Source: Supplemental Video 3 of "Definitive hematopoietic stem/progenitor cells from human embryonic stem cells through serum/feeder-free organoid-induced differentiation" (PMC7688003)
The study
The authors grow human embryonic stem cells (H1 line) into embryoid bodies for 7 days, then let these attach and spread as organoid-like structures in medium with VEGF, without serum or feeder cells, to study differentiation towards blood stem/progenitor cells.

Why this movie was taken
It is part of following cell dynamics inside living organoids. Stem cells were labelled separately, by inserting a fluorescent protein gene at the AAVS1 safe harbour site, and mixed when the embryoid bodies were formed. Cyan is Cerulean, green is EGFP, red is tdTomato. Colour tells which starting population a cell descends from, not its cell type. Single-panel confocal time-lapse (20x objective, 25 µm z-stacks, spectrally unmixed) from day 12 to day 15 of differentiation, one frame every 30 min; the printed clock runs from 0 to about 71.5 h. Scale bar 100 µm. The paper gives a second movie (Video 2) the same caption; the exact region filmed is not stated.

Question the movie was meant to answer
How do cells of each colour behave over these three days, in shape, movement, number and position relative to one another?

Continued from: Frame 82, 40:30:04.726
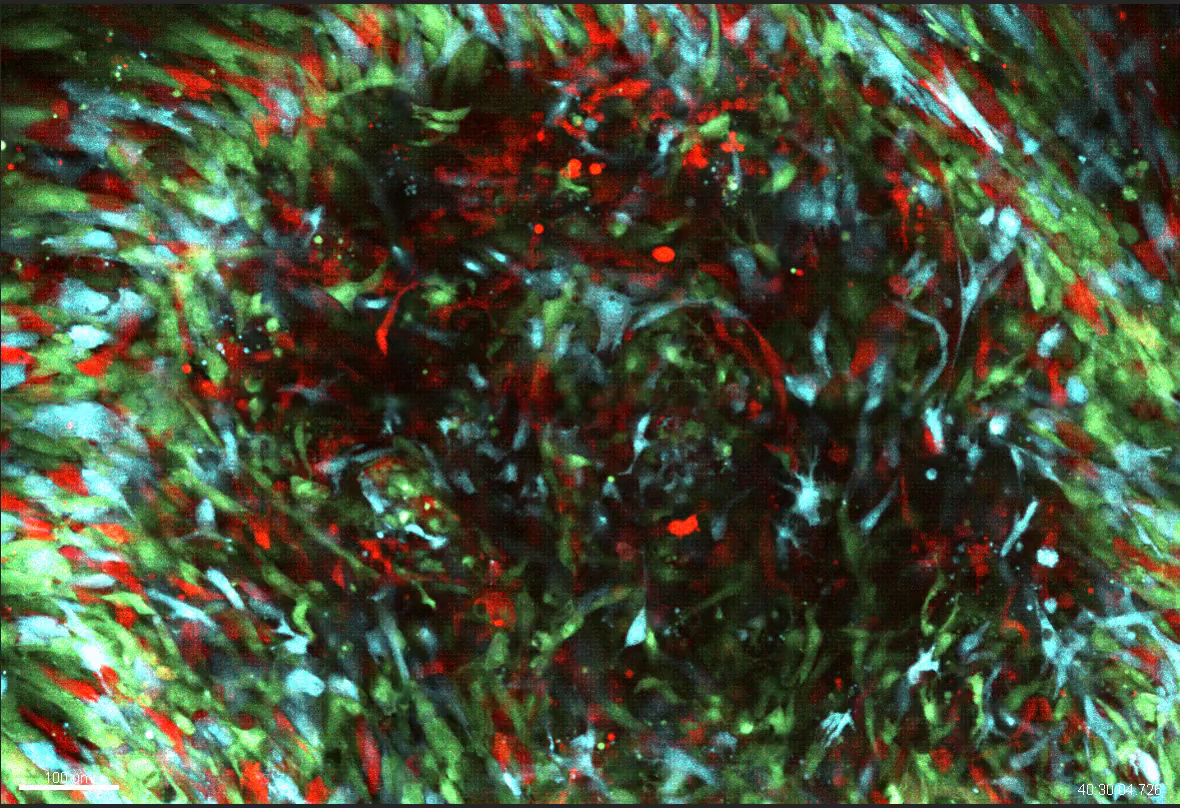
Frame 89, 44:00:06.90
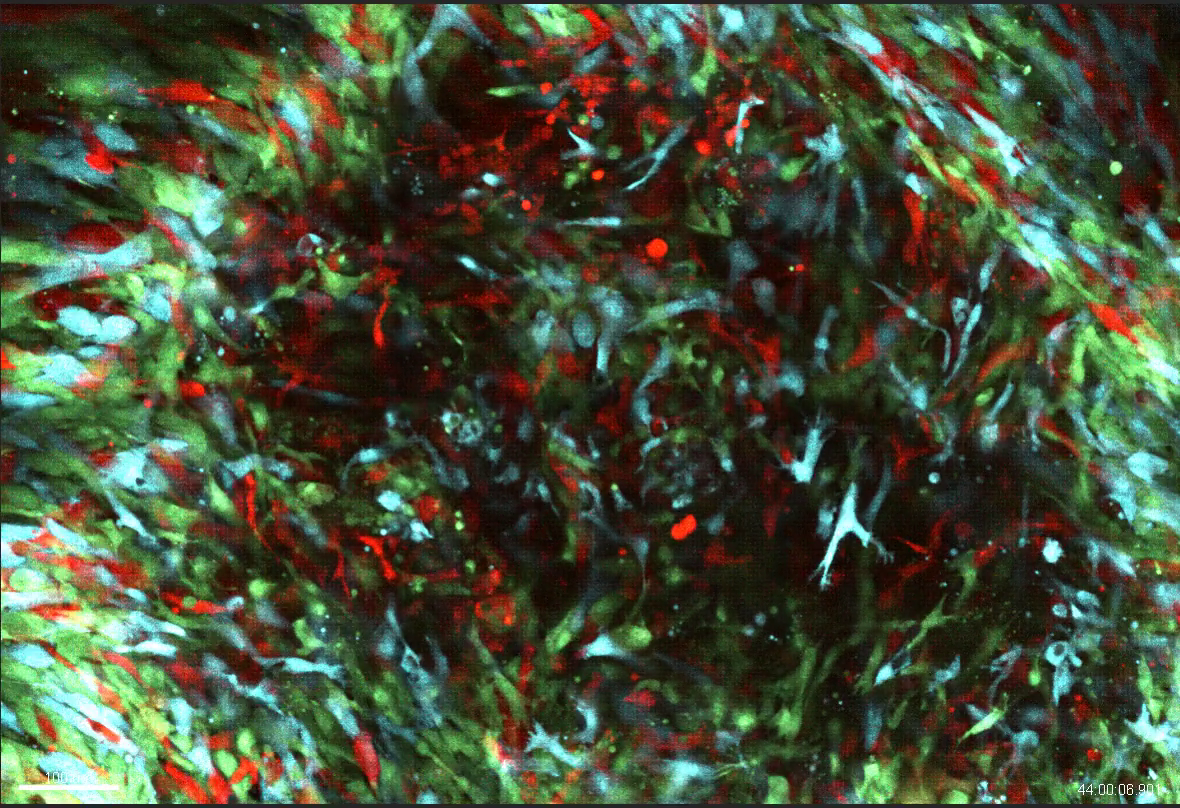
Cells inside the cavity remodel their shape while the sheet beside the nest keeps sliding along the rim at 3 to 5 µm/h. Beside the star-shaped Cerulean cell, a bright Cerulean spot appears at 41 h, lengthens by 42.5 h and by 44 h is a cell about 100 µm long with forked ends, probably pulling on matrix. A cell entering the imaged depth explains this better than division, since no rounding came first. Slender Cerulean cells also appear among tdTomato cells deeper in the cavity, so mixing continues.

The Cerulean-EGFP arch over the whorl breaks into shorter segments, so its renewed wrapping was brief. The tdTomato cell beneath it elongates, then becomes two-lobed again, confirming reversible shape change. Between whorl and nest, a cluster of Cerulean globules persists throughout, longer than earlier fragments; a dying cell or engulfed debris is possible.

In the sheet beside the nest, Cerulean patches hold together as they are carried along, and the outer gap stays closed. Two tdTomato cells round up briefly, perhaps for mitosis, but I see no daughters.

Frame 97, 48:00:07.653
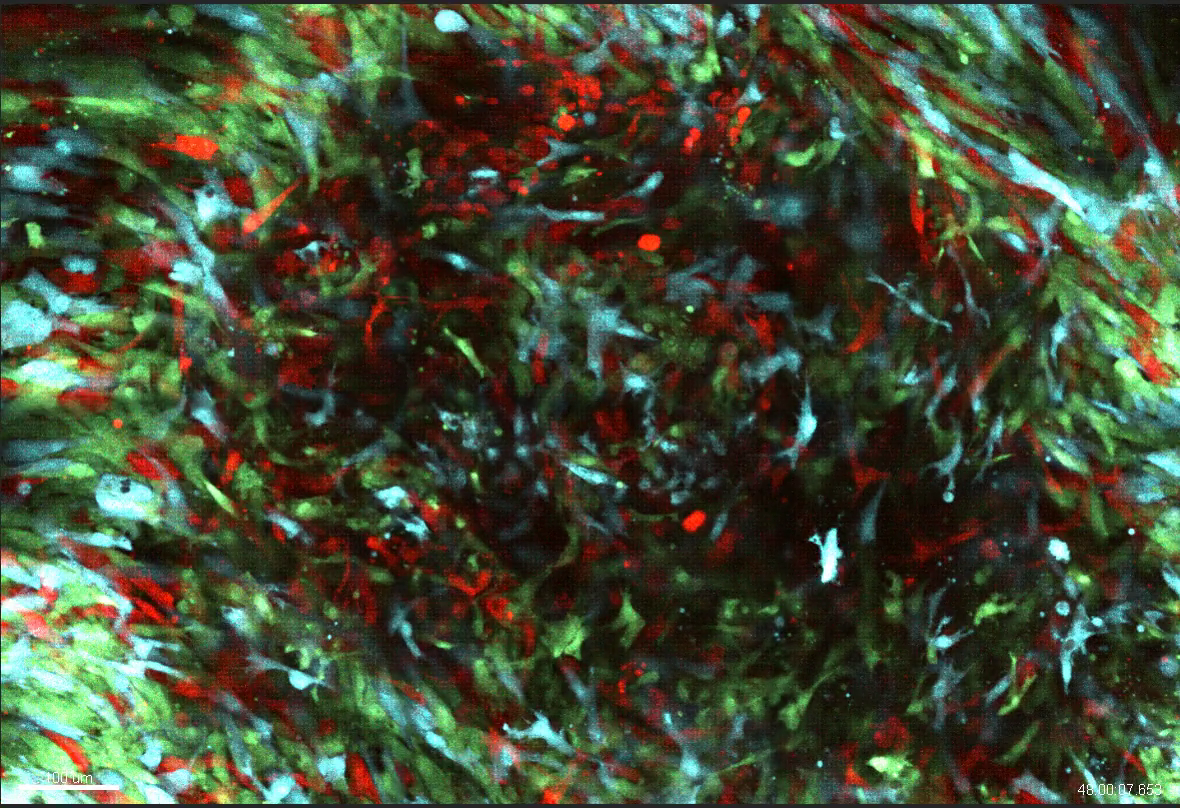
Cavity cells spend this interval mainly withdrawing the processes they had extended, so their anchorage appears reversible. The forked Cerulean cell loses one arm by about 45.5 h, stays hooked for an hour, then shortens to a ragged body about half its earlier length while remaining in place. Detachment at one end followed by contraction would explain this, though early death is possible. In the lower cavity, slender EGFP strands also give way to shorter, star-shaped cells.

At the inner edge of the sheet beside the nest, a rounded tdTomato cell draws out into an oblique spindle between about 45.5 and 47.5 h. Close by, tdTomato and EGFP cells curve around a small Cerulean cell and debris, forming a second, smaller whorl; they may be wrapping or clearing dying material.

At the far end of the cavity, tdTomato cells resolve into a cluster of round bodies. Blood-like cells or dying cells remain possible. The Cerulean globules persist but become finer, favouring debris over a living cell.

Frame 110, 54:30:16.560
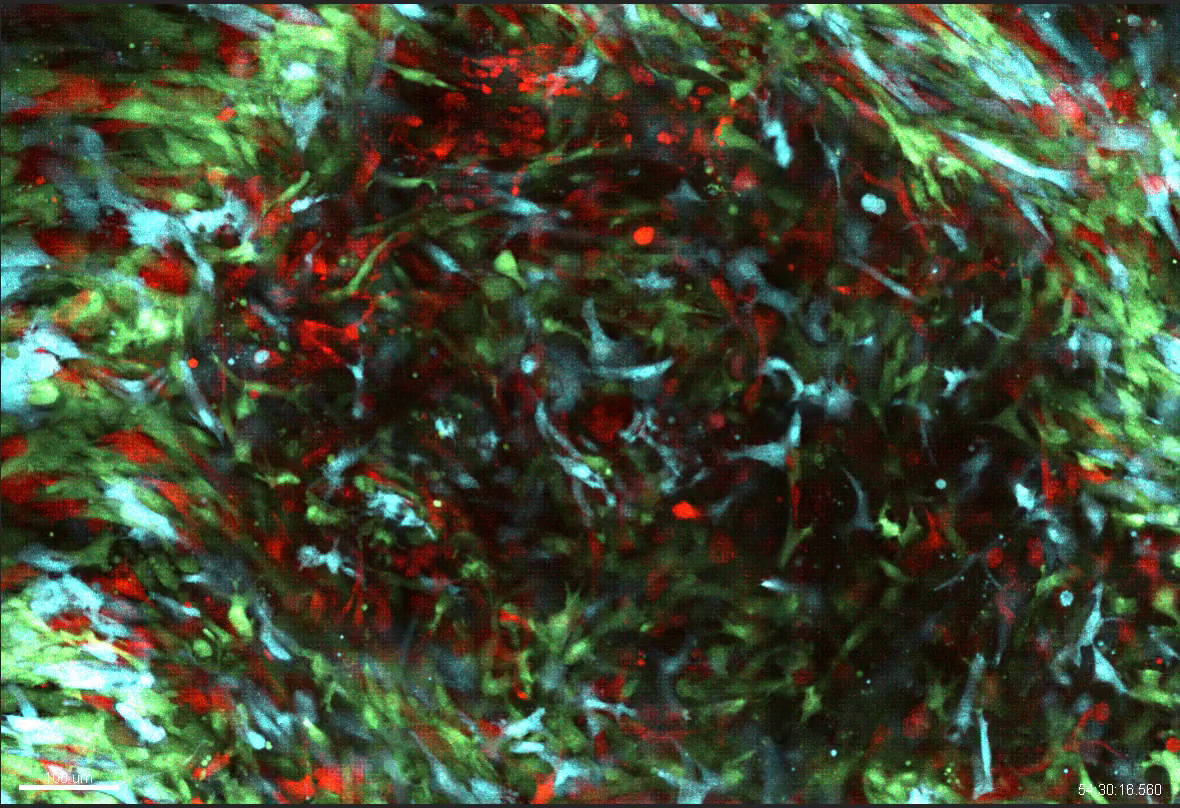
The sheet beside the EGFP-rich nest changes from a patchwork into a stream along the cavity. Broad, crowded cells dominate its inner margin until about 50 h. From 51 h, long EGFP and tdTomato cells line up obliquely there, and a hollowed Cerulean cell appears to become a spindle among them. The sheet is no longer spreading: its upper part slides along the rim at about 5 µm/h and drifts slightly toward the cavity. Shear from this flow, with mutual alignment, probably orders the cells, without any sorting by label.

Single-cell attachments remain temporary. The oblique tdTomato spindle keeps its length until 51 h, compacts by 52 h, is spiky at 52.5 h and is gone by 53 h, which suggests death, though leaving the imaged depth is possible; the small whorl beside it also dissolves, so it was not a lasting structure. In the cavity, the formerly forked Cerulean cell thins and disappears by 52.5 h without an obvious burst of fragments, favouring withdrawal or leaving the imaged depth over death. Another Cerulean cell nearby extends new arms, while the tdTomato cell beneath the whorl's former place stays put.

An EGFP cell looks round at 50 h only. Near the opposite rim, a Cerulean cell is spindle-shaped at 54 h, and two touching round bodies take its place at 54.5 h. That suits division, but separation is not yet shown.

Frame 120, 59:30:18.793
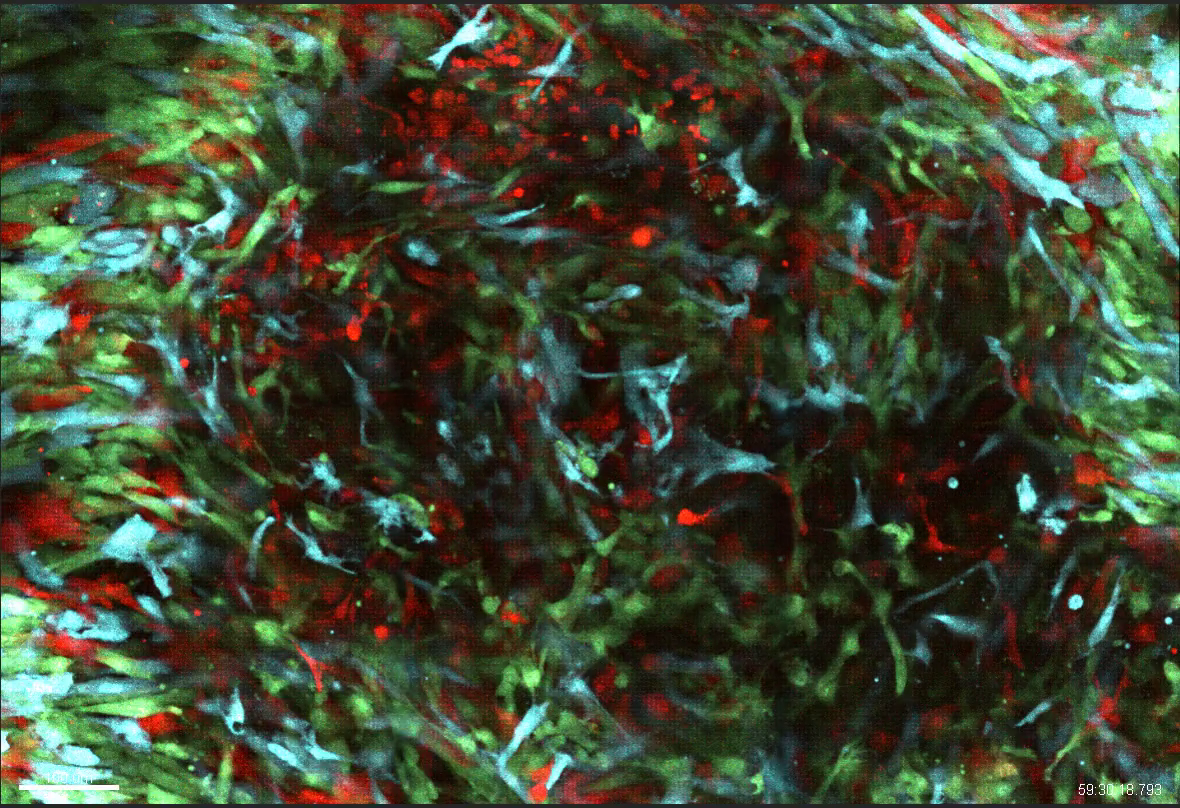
A cell death and its likely clean-up play out at the inner edge of the sheet beside the nest. A branched EGFP cell draws up into a bright compact body at 55 h and is a cluster of grains half an hour later, as in apoptosis. The grains dwindle while a tdTomato cell lies against them from about 57 h; by 59.5 h that cell is stretched and forked, and hardly any grains remain. Engulfment by a neighbour fits, which would make clearance independent of founder label, but uptake itself is not visible and the debris may simply have dispersed.

Near the opposite rim, the two touching round Cerulean bodies draw out by 55 h into two tapered cells lying end to end. This sequence from spindle to round pair to two cells is a strong candidate for completed division, although both soon leave the imaged depth.

In the sheet, a dark gap bordered by curved EGFP cells closes after 58.5 h. A frayed Cerulean patch just below it stays in place and resolves into a polygonal cell with a tail toward the cavity, probably by regaining adhesion.

Cavity cells extend again: where the whorl was, a Cerulean cell sends out a thin process roughly 100 µm long, and EGFP cells lengthen below. A round tdTomato cell above this place stays round and stationary throughout, too long for ordinary mitotic rounding.

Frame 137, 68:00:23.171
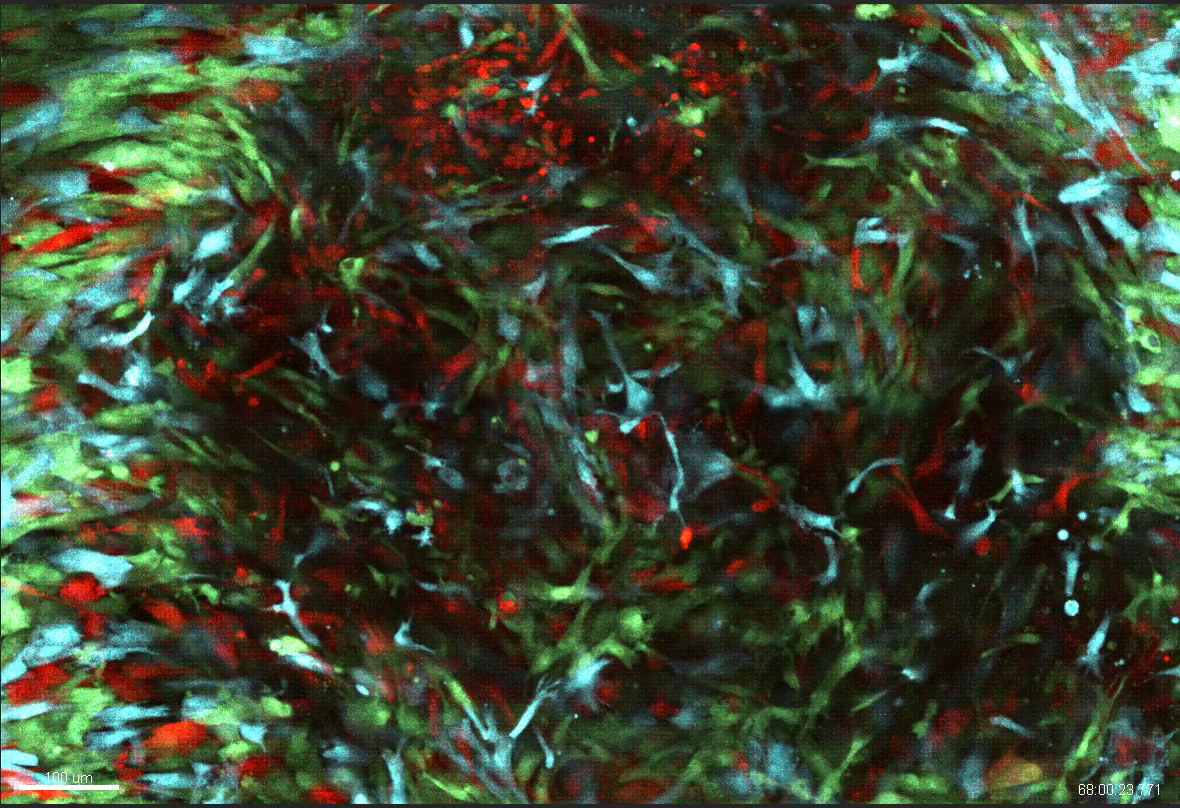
The sheet beside the EGFP-rich nest keeps its mixture while its cells repeatedly gain and lose traction. A dark gap beneath the polygonal Cerulean cell widens around 61 to 62.5 h as that cell stretches, then narrows; the cell withdraws its tail and has shifted about 30 µm outward by 68 h. At the sheet's inner edge, slender Cerulean and EGFP cells form an oblique bundle by 65 h that breaks up by 68 h, leaving a branched Cerulean cell and a formerly rounded EGFP cell, now elongated. Temporary alignment under tension fits. EGFP and Cerulean cells also fill the dim far corner, but tissue there slides along the rim and slightly toward the cavity, and tdTomato cells enter from the outer side. Arrival of cells from beyond this region therefore explains the filling better than further outward spread.

Where the whorl was, the Cerulean cell's long process retracts by 61 h. By 68 h a new branched one reaches toward the anchored tdTomato cell below, perhaps probing for a new attachment. The round tdTomato cell above becomes two-lobed at 61 h and elongates by 64 h, then can no longer be distinguished, so its rounding was reversible and not terminal.

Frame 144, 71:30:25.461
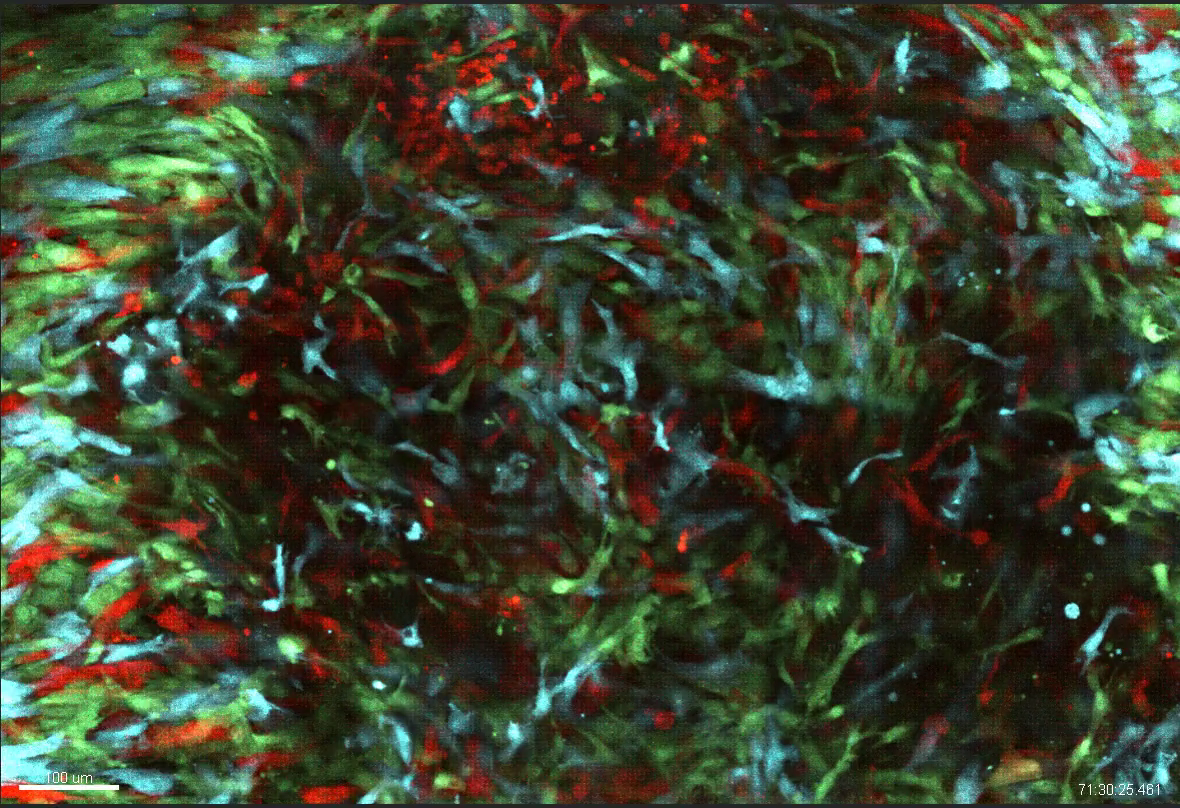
The cells end the recording still gaining and losing single attachments, within an outline that has lasted even though its inner structures have not. The belt still borders the sparse region and now moves little, while neither the whorl nor the nest's compact EGFP core can be recognised. At the inner edge of the sheet beside the nest, the branched Cerulean cell gives up its arms between 69 and 70 h, becoming hooked and then a straight rod with a swollen foot. Its EGFP neighbour swells, stretches and compacts again, without visible daughters. Deeper in the sheet, a rounded tdTomato cell apparently spreads into an oblique spindle between 69 and 70 h, alongside a Cerulean cell taking the same slant, probably by aligning with its neighbours.

Where the whorl was, the branched Cerulean process withdraws by 71 h while the tdTomato cell below stays, so probing formed no lasting link. Near the opposite rim, a Cerulean body remains round and in place, as it has apparently done since about 44 h. That excludes ordinary mitosis; a dead cell or a settled blood-like cell is possible.

Over three days the labels stayed intermixed, with no wholesale sorting by founder. Whether cell number rose remains unresolved.

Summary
Cells from three separately labelled stem-cell populations form a shared tissue in which sheets move collectively and single cells repeatedly attach and let go. At 0 h, mixed spindle cells form a belt around a sparse region holding a concentric whorl, with an EGFP-rich nest beside one side. From about 9 h on one side and 12 to 22 h on the other, the sheets spread outward, at roughly 2 to 5 µm/h beside the nest. After about 36 h that sheet instead slides along the rim at 3 to 6 µm/h, and from about 48 h it drifts slightly toward the cavity, so outward spreading does not continue to the end. Gaps open and close, as at 36 to 40.5 h.

Within the cavity, cells extend and withdraw long processes (44 to 48 h, 59.5 to 71 h), while one tdTomato cell holds its place. Some cells fragment, and debris disappears near 27.5 and 59.5 h. The inner structures are temporary: the whorl loosens by 27.5 h and is unrecognisable by 54.5 h, when the nest's compact EGFP core has also gone.

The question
The movie answers this partly. Shape is clearest: cells of every label switch among spindle, branched and rounded forms (22, 40.5, 54.5 h). Movement is shared too: mixed sheets spread and then slide together while cavity cells remodel individually, though half-hour sampling limits tracking. Position is mostly clear: the labels stay interspersed from 0 to 71.5 h, without wholesale sorting, but local enrichments exist, namely the early EGFP nest and a later tdTomato cluster at the cavity's far end. Number is unanswered: the best candidate for a completed division is one Cerulean cell at 54 to 55 h, deaths also occur, and cells enter and leave the imaged depth. Nothing here identifies blood progenitors or shows that any label behaves differently.

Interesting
1. Sheet cells beside the nest turn from running along the cavity (0 h) to pointing away from it: the mean axis of the outer sheet is about 65° from the rim by 32 h. Then the sheet's flow turns along the rim. Tension, free space or collagen may set both; a day-15 reconstruction from the same study shows fibres running beside elongated cells. I am confident of the turns but unsure of their cause. Laser cuts, myosin inhibition and collagen imaging over time would test it.

2. Round tdTomato bodies gather at the cavity's far end, where the area with strong tdTomato signal doubles from about 4% at 22 h to 8% by 38.5 h and then stays high. They could be a local clone, emerging blood-like cells or dying cells. The enrichment is clear, its origin is not. Faster imaging, caspase reporters, and CD34, CD43 and CD45 staining, with clonal barcodes, would separate these.

3. Neighbours may clear dead cells regardless of founder population. A Cerulean cell carries a tdTomato core from 35 to 38.5 h while changing shape, and EGFP grains from a broken-up cell vanish near a tdTomato cell by 59.5 h. My confidence in engulfment is moderate for the first and low for the second. Annexin V, a pH-sensitive uptake reporter, macrophage markers and three-dimensional imaging would test it.

